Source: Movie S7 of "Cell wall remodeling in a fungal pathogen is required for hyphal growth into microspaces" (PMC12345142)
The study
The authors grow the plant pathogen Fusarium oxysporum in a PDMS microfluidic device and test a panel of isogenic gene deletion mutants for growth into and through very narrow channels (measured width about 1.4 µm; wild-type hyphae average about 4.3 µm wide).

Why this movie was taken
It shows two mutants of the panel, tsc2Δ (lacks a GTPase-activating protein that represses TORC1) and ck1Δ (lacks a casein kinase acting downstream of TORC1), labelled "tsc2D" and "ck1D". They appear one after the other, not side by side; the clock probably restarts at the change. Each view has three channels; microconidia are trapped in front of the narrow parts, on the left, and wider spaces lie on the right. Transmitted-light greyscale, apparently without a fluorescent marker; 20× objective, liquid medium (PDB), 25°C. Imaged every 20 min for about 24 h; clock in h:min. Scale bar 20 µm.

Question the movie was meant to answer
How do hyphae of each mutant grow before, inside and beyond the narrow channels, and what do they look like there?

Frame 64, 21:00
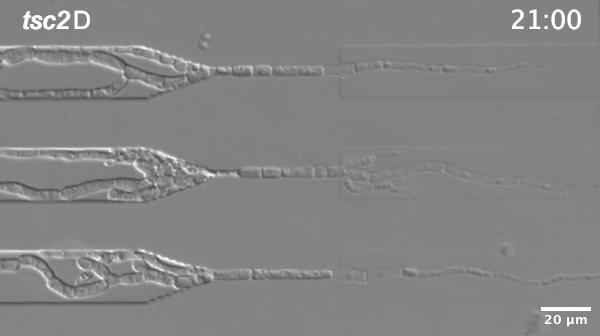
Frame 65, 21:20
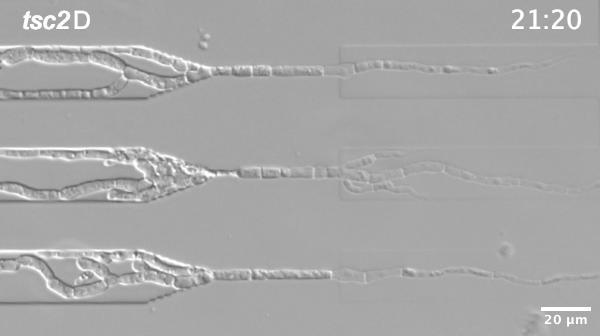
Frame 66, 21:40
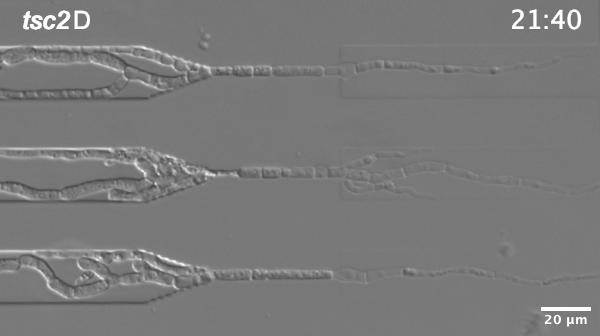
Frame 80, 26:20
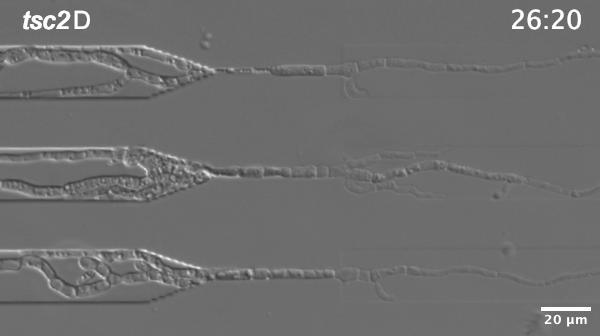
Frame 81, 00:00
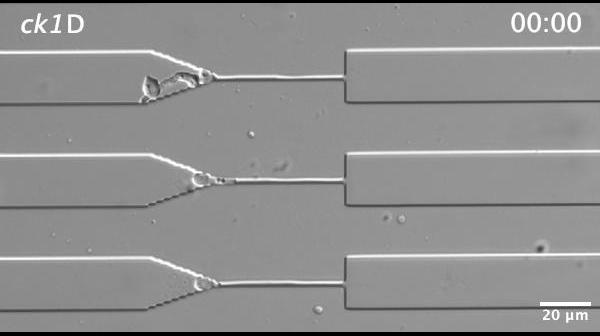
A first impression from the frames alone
Septum-bounded confined compartments collapse stepwise while the hypha beyond the exit stays full. Seen: in tsc2Δ the first middle compartment narrows at 19:40-20:20, and upper compartments collapse by 23:00-23:20. In ck1Δ all three independent hyphae start losing compartments within about two hours (14:40-16:40), leaving beaded threads, along the whole upper channel by 20:00. Each loss stops for a time at a cross-line, and hyphae past the exits keep their width, septa and contents. Many unconfined hyphae upstream, of similar or greater age, also stay plump, so age alone explains this poorly. Established: ascomycete septal pores can be plugged by Woronin bodies after wounding. Inference: long confinement makes compartments prone to lysis or programmed death, and plugged septa turn the far hypha into an independent colony. The earlier comparison found no comparable collapse in three wild-type channels up to 22:40, so a TORC1-pathway link is possible but unproven.

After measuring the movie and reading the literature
Squeezed fungal cells deflate one by one
In 5 of 6 filmed threads of two Fusarium mutants, cells that had sat in a very narrow channel for roughly 12 to 19 hours suddenly thinned to about the width of an empty channel, usually while the cell across the next cross-wall stayed full; whether they died, and why, was not tested.

What cannot be claimed comes first. No dye, cytoplasmic marker, septal marker, wide-channel control or replicate field exists, so death, septal plugging, confinement as the cause and a genotype effect are untested. Wild type is also not a clean negative: one of three hyphae is undecided.

What is seen is solid. In Movie S7 about ten confined compartments in 5 of 6 hyphae (tsc2Δ 2 of 3, ck1Δ 3 of 3) thin after roughly 12-19 h in the channel, estimated by eye. Apparent width falls from 4.4-5.5 to 3.2-4.0 µm, and 5 of 5 measured exit-side neighbours across a septum do not thin in the same frames. Strips show sharp boundaries and beaded remains. Focus cannot do this. A contrast-relative width confirmed tsc2Δ but not ck1Δ, where it fails on beads.

The first reading needs narrowing. Lower tsc2Δ did not collapse. In lower ck1Δ the second compartment fell before the first. In upper tsc2Δ three compartments fell almost together. In both affected tsc2Δ channels the unconfined funnel cell fell at the same moment, which speaks against confinement as the sole trigger.

An empty channel reads 3.8 µm by the same rule, so collapsed stretches lie at about empty-channel width. The authors attribute channel widening to turgor. I infer that turgor was lost, most likely by death or lysis, and that the PDMS sprang back. Hyphae beyond the exits look full and septate; that they live independently is inference.

fmk1Δ shows no collapse in 2 of 2 hyphae to 28:00, and wt none in two of three to 22:40. Upper wt fell from 5.35 to 3.96 µm in apparent width amid focus changes, and its likely still in Fig 1A is unreadable. The other movies are too short or too crowded. All ck1Δ onsets lie within two hours, so a run-wide trigger remains open.

The text read does not describe collapse, although Fig 1A prints thinned compartments without marking them. Figs 4 and 5 and the Methods were not opened. The nearest paper opened, PMC8092280, reports polarity loss and extra septa in the same channels, not late collapse in the passages read. What remains as possibly new is the delayed, septum-bounded thinning of settled cells. Containment of a dead compartment by septa is a known kind of event (abstracts). A viability dye and cytoplasmic GFP in many wt, mutant and wide channels would decide.

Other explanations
1. Ageing or autolysis of old compartments, irrespective of confinement (0.35; compatible with death). For: mostly spore-proximal; two tsc2Δ funnel cells also fall. Against: most spores and free upstream hyphae stay plump by eye, unscored; ck1Δ lower compartment 1 outlives compartment 2.

2. A shared event in the run, such as medium flow or light (0.25). For: onsets in 3 of 3 ck1Δ hyphae fall between 15:00 and 16:40. Against: tsc2Δ onsets differ by over 3 h. Not excluded.

3. Living low-turgor compartments squeezed by PDMS (0.12). For: width returns to the empty value. Against: abrupt, beaded, mostly lasting. Needs a viability dye.

4. Rupture starting in the funnel cell (0.3, tsc2Δ only). For: simultaneous fall in 2 of 2 affected tsc2Δ channels. Against as a general cause: ck1Δ middle and lower spores stay full.

5. Crushing by crowded funnel growth: possible for tsc2Δ; not for ck1Δ middle, with only a spore there.

6. Focus or display artefact (below 0.02): same-frame neighbours are unchanged in 5 of 5.

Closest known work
PMC8092280 (opened, keyword passages only) is the nearest: same 1 µm channels, several fungi, loss of polarity and twice the septa in depolarised hyphae. The passages read do not mention late collapse of settled compartments; the paper was not read whole.
Abstracts or openings only: PMC8262946, hyphal tips in the same channels become fragile and rupture, during passage; PMC5519613, dissected Aspergillus niger hyphae often continue, helped by Woronin bodies; PMC10023807, septal pore closure on wounding or stress; PMC9786551, F. oxysporum ck1Δ has high Pma1 activity; PMC11684722, confinement and fungal behaviour, overlap not excluded.
What may be new: delayed thinning of settled, septum-bounded compartments inside the channel, to about its empty width.

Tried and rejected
Contrast-relative width: failed its positive control in ck1Δ and dropped to 0.55-0.78 in all wt segments at a focus change near frame 54; not used for controls.
Absolute width normalised to the channel in each frame: minimum sustained ratios 0.88-1.00 in fmk1Δ, 0.56-0.74 at most visible collapses, but only 0.80-0.93 in ck1Δ upper, a visible collapse it misses because the whole channel shrinks. It also gave 0.73 in two wt middle segments and 0.78-0.79 in two wt upper segments, without a collapse visible in strips. So this scan cannot prove absence in wt.
Unnormalised wt upper width fell 5.35 to 3.96 µm, similar in size to tsc2Δ upper (5.35 to 3.56); focus change is likely but not proven.
First wt/fmk1Δ strips used wrong rows and were discarded. A strict wave from the spore was rejected.

